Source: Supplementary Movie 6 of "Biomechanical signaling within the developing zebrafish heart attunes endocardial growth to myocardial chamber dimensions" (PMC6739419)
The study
The authors ask how growth of the endocardium, the inner lining of the heart, is coordinated with that of the surrounding myocardium. They use conditions known to enlarge the myocardial atrium, and cut single endocardial cell junctions with a UV laser to probe the mechanical state of the tissue.

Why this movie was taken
It is the nkx2.5/nkx2.7 double morpholino knockdown example in a set of cuts that includes wild type and Wnt8a overexpression. The live embryo is at 40 hpf, anaesthetised with tricaine to pause the heartbeat. Tg(act2:myl12.1-EGFP) labels non-muscle myosin II: beneath the membrane in endocardial cells, and also in the myocardium. One panel, single optical plane, apparently inverted grey (dark = signal). Labels name myocardium and endocardium; yellow arrows were added by the authors. Cuts were about 4 µm, on a short atrial junction perpendicular to blood flow, near the inflow tract. Images were taken every 0.2 s, for 15.6 s according to the paper; the file has more frames than this implies, so playback timing is uncertain. No clock or scale bar is visible in the frames supplied.

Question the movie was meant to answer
How does the labelled myosin at an endocardial junction behave after a laser cut in this knockdown?

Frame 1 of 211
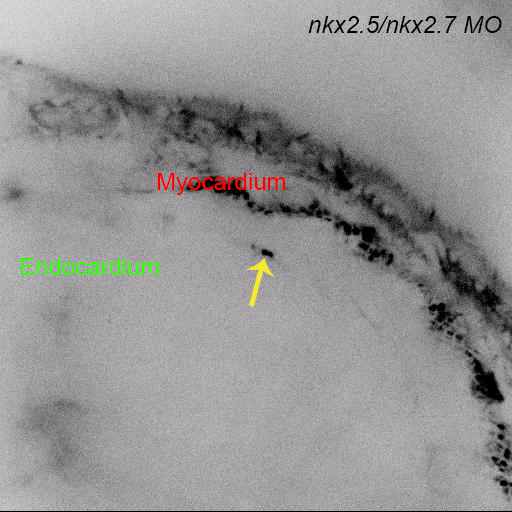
The atrium of this embryonic heart is two nested sheets: a contractile myocardium outside and a thin endocardium lining the lumen, with extracellular matrix between them. Endocardial cells hold together at junctions, where non-muscle myosin II pulls on cortical actin. A junction's tension can therefore come from its own myosin or from stretch imposed by the surrounding chamber wall. Losing nkx2.5 and nkx2.7 enlarges the atrial myocardium, so the lining has a bigger chamber to cover, and probably is stretched more. Tricaine has stopped the beat, leaving resting tension as the thing to probe. Cutting a junction removes its load-bearing link: if it was taut, its ends should spring apart within seconds, at an initial speed set by tension against viscous drag.

At this moment the arrowed endocardial junction carries a compact, strong myosin patch with a fainter spot beside it, and I see no clear gap to suggest it has been cut. Little other endocardial outline lies in this single optical plane. The beaded, myosin-rich band curving around it, beside the label, is probably the myocardial wall; the more diffuse outer layer may be overlying pericardial or body-wall tissue. One still frame cannot show how much tension the junction bears.

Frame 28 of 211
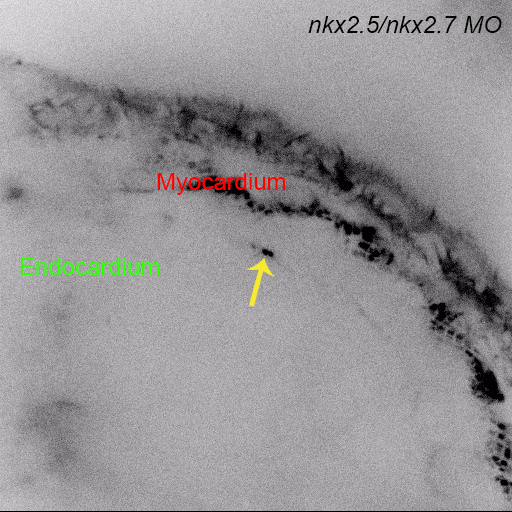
The endocardial junction is at mechanical rest: its myosin patch and the fainter spot beside it keep their place and spacing, with no gap opening and no ends drawing apart. The patch looks marginally slimmer, but that is within frame-to-frame variation. This is probably still the uncut state. Stillness does not mean slackness, because a taut junction stays put as long as its neighbours pull back equally; only cutting it would expose that balance.

The myocardial myosin band also holds its shape, with no contraction passing along it, so the tricaine arrest is holding and the wall is not visibly tugging the lining. That makes this a useful baseline for judging any later abrupt local movement at the junction. A very faint line on the lumen side of the myocardium, farther along the wall, persists too and may be more of the endocardial lining, grazed by this optical plane.

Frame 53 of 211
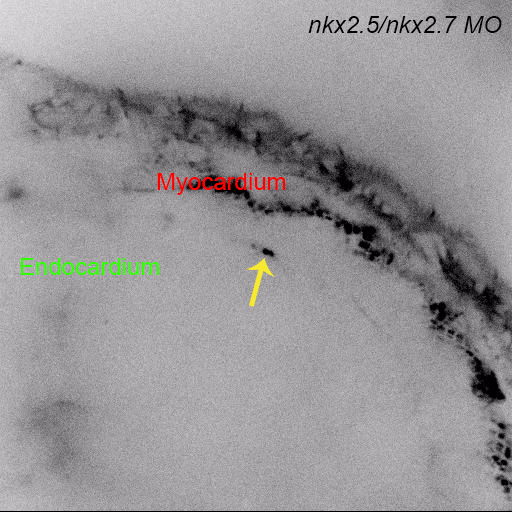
The endocardial junction is still holding at mechanical balance. Its myosin patch and the fainter neighbouring spot keep their spacing and strength throughout, so nothing shows a severed link or recoiling ends. A taut junction that had just been cut should separate fastest at first, so this steadiness suggests the cut has not yet happened. A cut of a slack junction could look similar, though, and the frames cannot fully exclude it.

The steady myosin signal also argues against an ongoing contractile pulse at this junction. In other epithelia, junctional myosin exchanges over tens of seconds, so a constant patch probably reflects balanced turnover rather than fixed molecules.

The myosin clumps of the myocardium sharpen or blur slightly but do not travel, which fits small focal drift in an arrested wall. The faint line on its lumen side also persists, keeping a grazed endocardial border plausible.

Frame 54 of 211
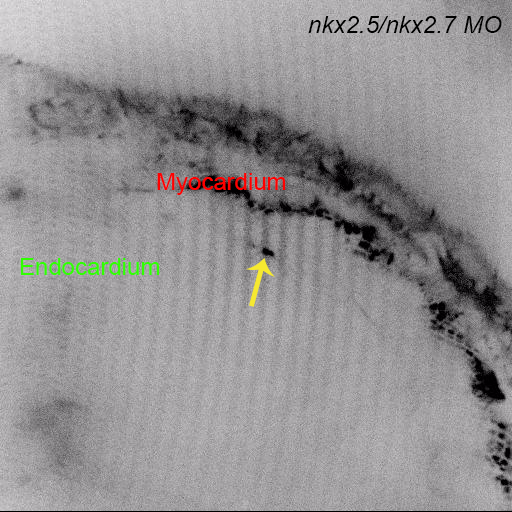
The endocardial junction is probably being hit by the UV laser now. Regular parallel bands appear abruptly between adjacent frames, strongest around the arrowed junction, and cross lumen and tissue alike. That pattern fits laser light leaking into the image rather than new myosin fibres, which could not assemble across cell-free lumen so quickly. If so, the earlier frames were indeed the uncut baseline.

The junction has not yet responded mechanically: its main myosin patch stays compact and in place, with no gap or separating ends. The fainter neighbouring spot is harder to read because a band overlies it, so its apparent weakening is not evidence of myosin loss. A pulse may still be breaking the actomyosin cortex and adhesions, with recoil only beginning once the link fails. The myocardial myosin band keeps its shape, so the wall shows no twitch that would confuse the reading. The next few frames, when recoil should be fastest, are the informative ones.

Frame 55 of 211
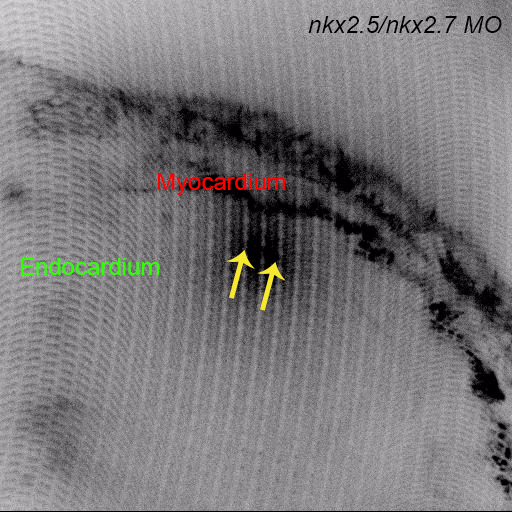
The endocardial junction is now almost certainly under the UV cut. The banding seen one frame earlier has intensified across lumen and tissue alike, peaking over the junction, which supports reading it as laser light. The dark flare there is not myosin recruitment: in other tissues, myosin gathers at wounds over seconds to minutes, and not in cell-free lumen.

The laser is probably breaking the actomyosin cortex and its adhesions, so tension the junction carried would pass to its neighbours and draw the cut ends apart. The authors now place two arrows, set about twice as far apart as the fainter spot and main patch had been. They therefore mark two ends that have already separated rather than the uncut positions. I cannot confirm that separation here, because the pale gap between the two dark lobes follows the laser banding and glare hides the myosin.

The myocardial band keeps its course, with no sign that the pulse triggered a contraction. Recoil can be judged only once the flare clears.

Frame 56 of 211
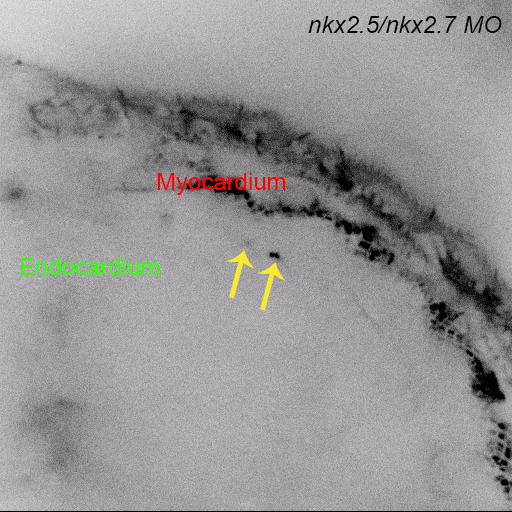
The endocardial junction has sprung open, so it was under tension when cut. The flare vanishes in one frame, too fast for myosin to disperse, confirming that it was laser light. What remains is a compact, two-lobed myosin patch at one arrow and a faint smudge at the other, with no labelled link between them.

Both have moved since the last readable frame, in opposite directions. The strong patch lies almost a quarter of the arrows' spacing farther from the cut, and the fainter end about a fifth the other way. Their separation has nearly doubled, from about half the arrows' spacing to about nine-tenths. Opposite movement within the two laser frames is what a severed taut link should show, and neither bleaching nor drift of the heart could produce it. The glare hides the fastest part, so this is only a lower limit on the initial speed.

The strong patch has lost nearly a third of its labelled myosin and the fainter end about half, probably through destruction or bleaching beside the cut, perhaps partly by leaving this plane. The nearest myocardial beads shift only slightly and keep their beaded course, so the damage is local and no wall contraction drives the opening.

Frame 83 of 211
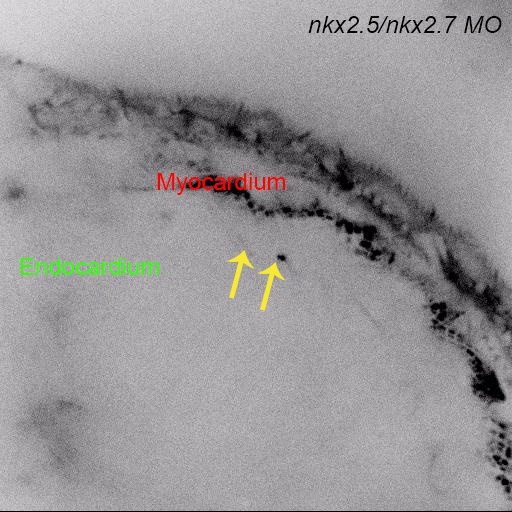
The cut endocardial junction keeps recoiling, and both of its ends take part. The strong myosin patch slides away from the cut by roughly a fifth of the arrows' spacing, while the faint opposite end retreats the other way by about a quarter. Their separation grows from about nine-tenths to nearly one and a half times the arrows' spacing, while the nearest myocardial beads hardly move. Ends moving apart beside a still wall rule out drift of the whole heart or a wall contraction as the cause.

The patch moves quickest just after the pulse and then slows to a creep, as expected when stored tension relaxes against viscous drag from cytoplasm, neighbouring cells and matrix. The fainter end also blurs as it retreats, so its exact position is less certain.

The two-lobed patch becomes more compact and tilts, probably because its actomyosin is collapsing or rotating slightly out of this plane. The faint line running from it away from the cut, just detectable before the pulse, becomes clearer and is possibly the intact cortex or neighbouring border pulling it. Whether the tension comes from local myosin or from stretch by the enlarged atrium remains open.

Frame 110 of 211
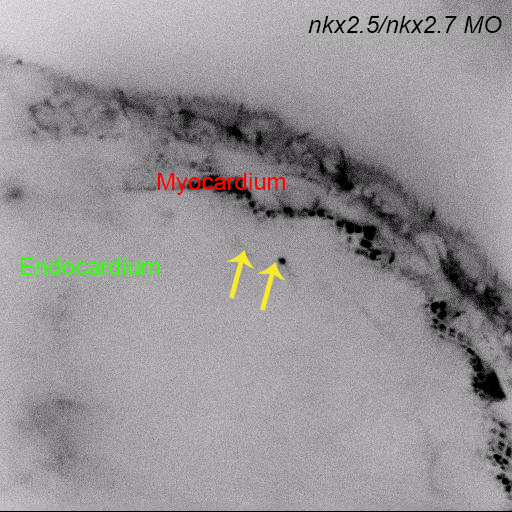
The cut endocardial junction has nearly finished recoiling and is settling into a new mechanical balance. Its strong myosin patch shifts by about a tenth of the arrows' spacing, mostly sideways to the line between the arrows. The faint opposite end, now more diffuse, retreats by a similar amount, so the gap widens only a little more, to roughly one and a half times the arrows' spacing. This slowing fits most of the stored tension having been released, with surrounding cortex and matrix now carrying the load.

The patch also rounds from two lobes into one compact spot, gradually. Probably the loose actomyosin end is drawing together, although slight tilting or focal drift could do the same. The faint line trailing from it, away from the cut, persists and supports the idea of an intact border still attached there.

No myosin bridges the gap, so I see no repair of the link or wound-type recruitment yet. A faint point beside the far end is no more than a trace. The myocardial beads barely move, so the wall is not driving the ends apart.

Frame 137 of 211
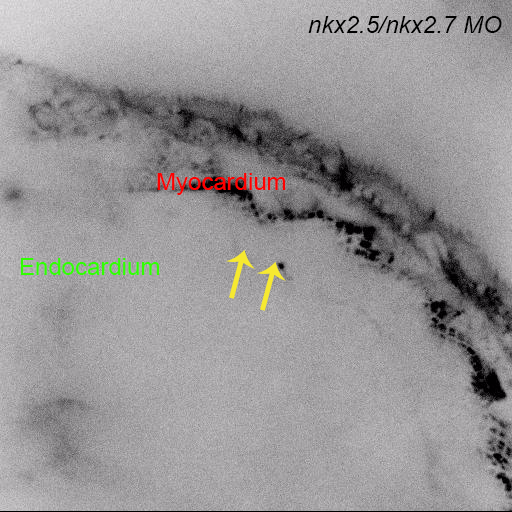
The cut endocardial junction has stopped opening. Its strong myosin spot ends this interval about as far from the other arrow as it began, so most of the tension released by the cut has probably dissipated and the still-connected cortex and neighbouring cells are holding the end in place.

The spot does creep by a little over a tenth of the arrows' spacing, but toward the lumen, across the line between the arrows. The nearest myocardial beads sag the same way by about a tenth, while clumps farther along the wall hardly move. This sideways creep is therefore probably slow, local settling of wall and lining together, or a slight change in the optical plane, rather than further recoil.

The spot looks slightly smaller because the authors' arrow begins to cover its edge, so this is not evidence of myosin loss. Its faint trailing line persists. The opposite end is now only a diffuse streak, too vague to measure. No myosin bridges the arrows, so I see no repair yet.

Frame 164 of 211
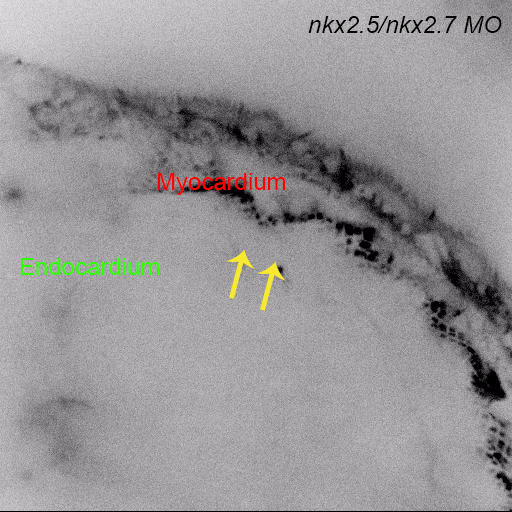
The cut endocardial junction holds its new balance: the surviving myosin spot stays about as far from the other arrow as before, so the tension released by the cut appears spent. A plateau fits an end held by intact cortex, neighbouring cells and matrix, and the faint trailing line beyond the spot still suggests such an attachment.

The spot continues its slow creep toward the lumen, by about a tenth of the arrows' spacing. The nearest myocardial beads sag the same way by a similar amount, while clumps farther along the wall stay put. This strengthens the view that the late movement is mostly local settling of wall and lining together, or a slight tilt of the tissue through the optical plane, rather than further recoil.

The authors' arrow now overlaps the spot, so its apparent shrinkage cannot be read as myosin loss. No labelled link reappears between the arrows, so I see no repair on this timescale.

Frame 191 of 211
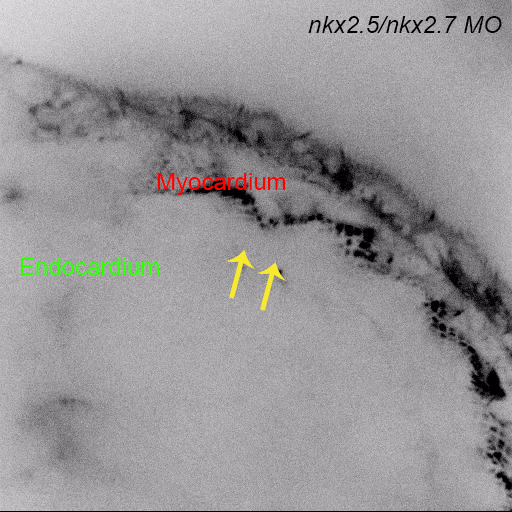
The cut endocardial junction stays open and close to mechanical balance. Its visible myosin spot ends no measurably farther from the other arrow, so I see no renewed recoil, and the surrounding cortex and neighbouring cells are still holding the end. The lumenward creep has slowed but not stopped: the nearest myocardial beads sag by a further one-twentieth or so of the arrows' spacing, roughly two-thirds as far as over the preceding interval of equal length. The visible part of the spot shifts by a similar amount, though the authors' arrow hides too much of it for a precise figure. Clumps farther along the wall hardly move. Local settling of wall and lining is therefore slowing, though focal drift would look much the same.

No myosin bridges the gap, so there is still no sign of repair. In other epithelia wound responses often take tens of seconds to minutes, so this recording may simply be too short. The trailing line remains visible just past the arrow and looks slightly darker. That could be a little myosin drawing together there, but the patch's edge emerging beneath the arrow would look the same, so I do not count it as recruitment.

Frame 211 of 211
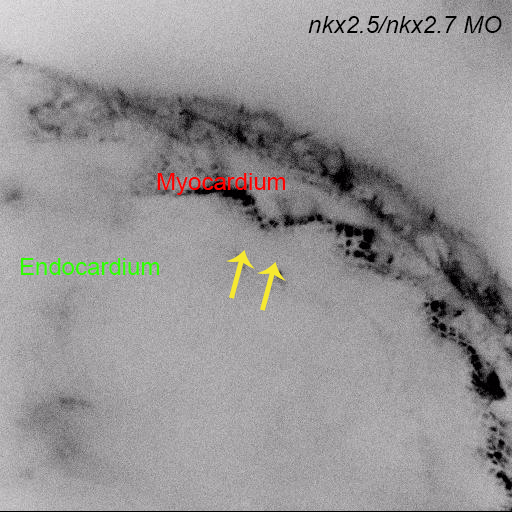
The cut endocardial junction ends the recording open and near mechanical balance. Its myosin spot, mostly hidden by the authors' arrow, gets no measurably farther from the other arrow, so the remaining cortex and neighbouring cells probably carry the load the cut link once bore. The nearest myocardial beads still sag very slowly toward the lumen, at about the pace of the previous interval, so wall settling or focal drift has not fully ended.

No labelled myosin bridges the gap, so I see no repair of the link in this plane. The short trailing line beside the arrow stays visible, but overlap prevents me from saying whether myosin is building up there.

Across the movie, a steady junction opened abruptly under the pulse, its ends kept parting more slowly, and the gap reached a plateau, as expected when a taut viscoelastic link is severed. One end could be followed clearly and the other, much fainter, only through the early opening. The cut shows that tension was present, but not whether it came from junctional myosin or stretch by the enlarged atrium, nor whether it exceeds normal. That needs initial recoil speeds from many cuts, compared with wild type.

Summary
The embryonic atrium is a contractile myocardium lined by thin endocardium, whose cells stay joined while myosin II pulls on their cortical actin. Junctional tension can come from that myosin, from stretch by the chamber wall, or both. Playback timing is uncertain, so I give frames rather than seconds.

Through frames 1–53 the junction's myosin patch and a fainter spot kept their places, in apparent force balance. Laser interference appeared in frames 54–55 and had cleared by 56. By then the two had moved in opposite directions and their separation had nearly doubled, from about half the arrows' spacing to nine-tenths. It reached nearly one and a half times that spacing by frame 83, rose only slightly by 110, and then levelled off. The strong end alone moved by almost half the arrows' spacing between frames 54 and 83, half of it hidden by the glare. This is how tension relaxes against viscous tissue. Later movement was lumenward, shared with the nearest myocardium, and slowed without quite stopping. No repair was visible by frame 211.

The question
The labelled myosin springs away from the cut on both sides during the pulse, keeps retreating more slowly and then stops opening, so this junction was under tension. Frames 54, 56 and 83 show the change, and 110–137 the plateau. Nearby myocardial beads hardly moved up to frame 83, and the ends moved oppositely, which excludes whole-heart drift and bleaching as the cause. Visible myosin does not rebuild the link.

In the authors' wild-type and cadherin-5 knockdown examples both ends also part and slow, so recoil itself is not special to this knockdown. The glare hides the fastest movement, the second end is faint and becomes diffuse after about frame 110, and the movies carry no scale. One cut cannot show whether tension exceeds wild type, or whether enlargement of the atrium causes it.

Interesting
First, the myocardium nearest the cut sags toward the lumen from about frame 110, in total by nearly a third of the arrows' spacing, while clumps farther along move little, and the myosin end creeps the same way. Wall and lining may be coupled through the matrix, with the cut relaxing both. Confidence is low: the wild-type and cadherin-5 examples show a similar late inward creep, so slow deflation of an arrested atrium, or tilt, may be enough. Sham pulses in the lumen, uncut hearts, fast volumetric imaging and hyaluronidase treatment would test this.

Second, the two-lobed myosin patch becomes a compact spot by frame 110. The freed actomyosin may be contracting once unloaded. Confidence is low to moderate, since the pulse removed nearly a third of the patch's signal at once and rotation could contribute. Imaging actin with myosin, with and without blebbistatin, would help.

Third, myosin is unequal along the junction before the cut, with a strong patch and a much fainter spot (frame 1). Force generation might concentrate at one vertex, or the plane may graze a tilted junction. Confidence is low. Volumetric imaging with a junction marker, in wild type too, would distinguish these.

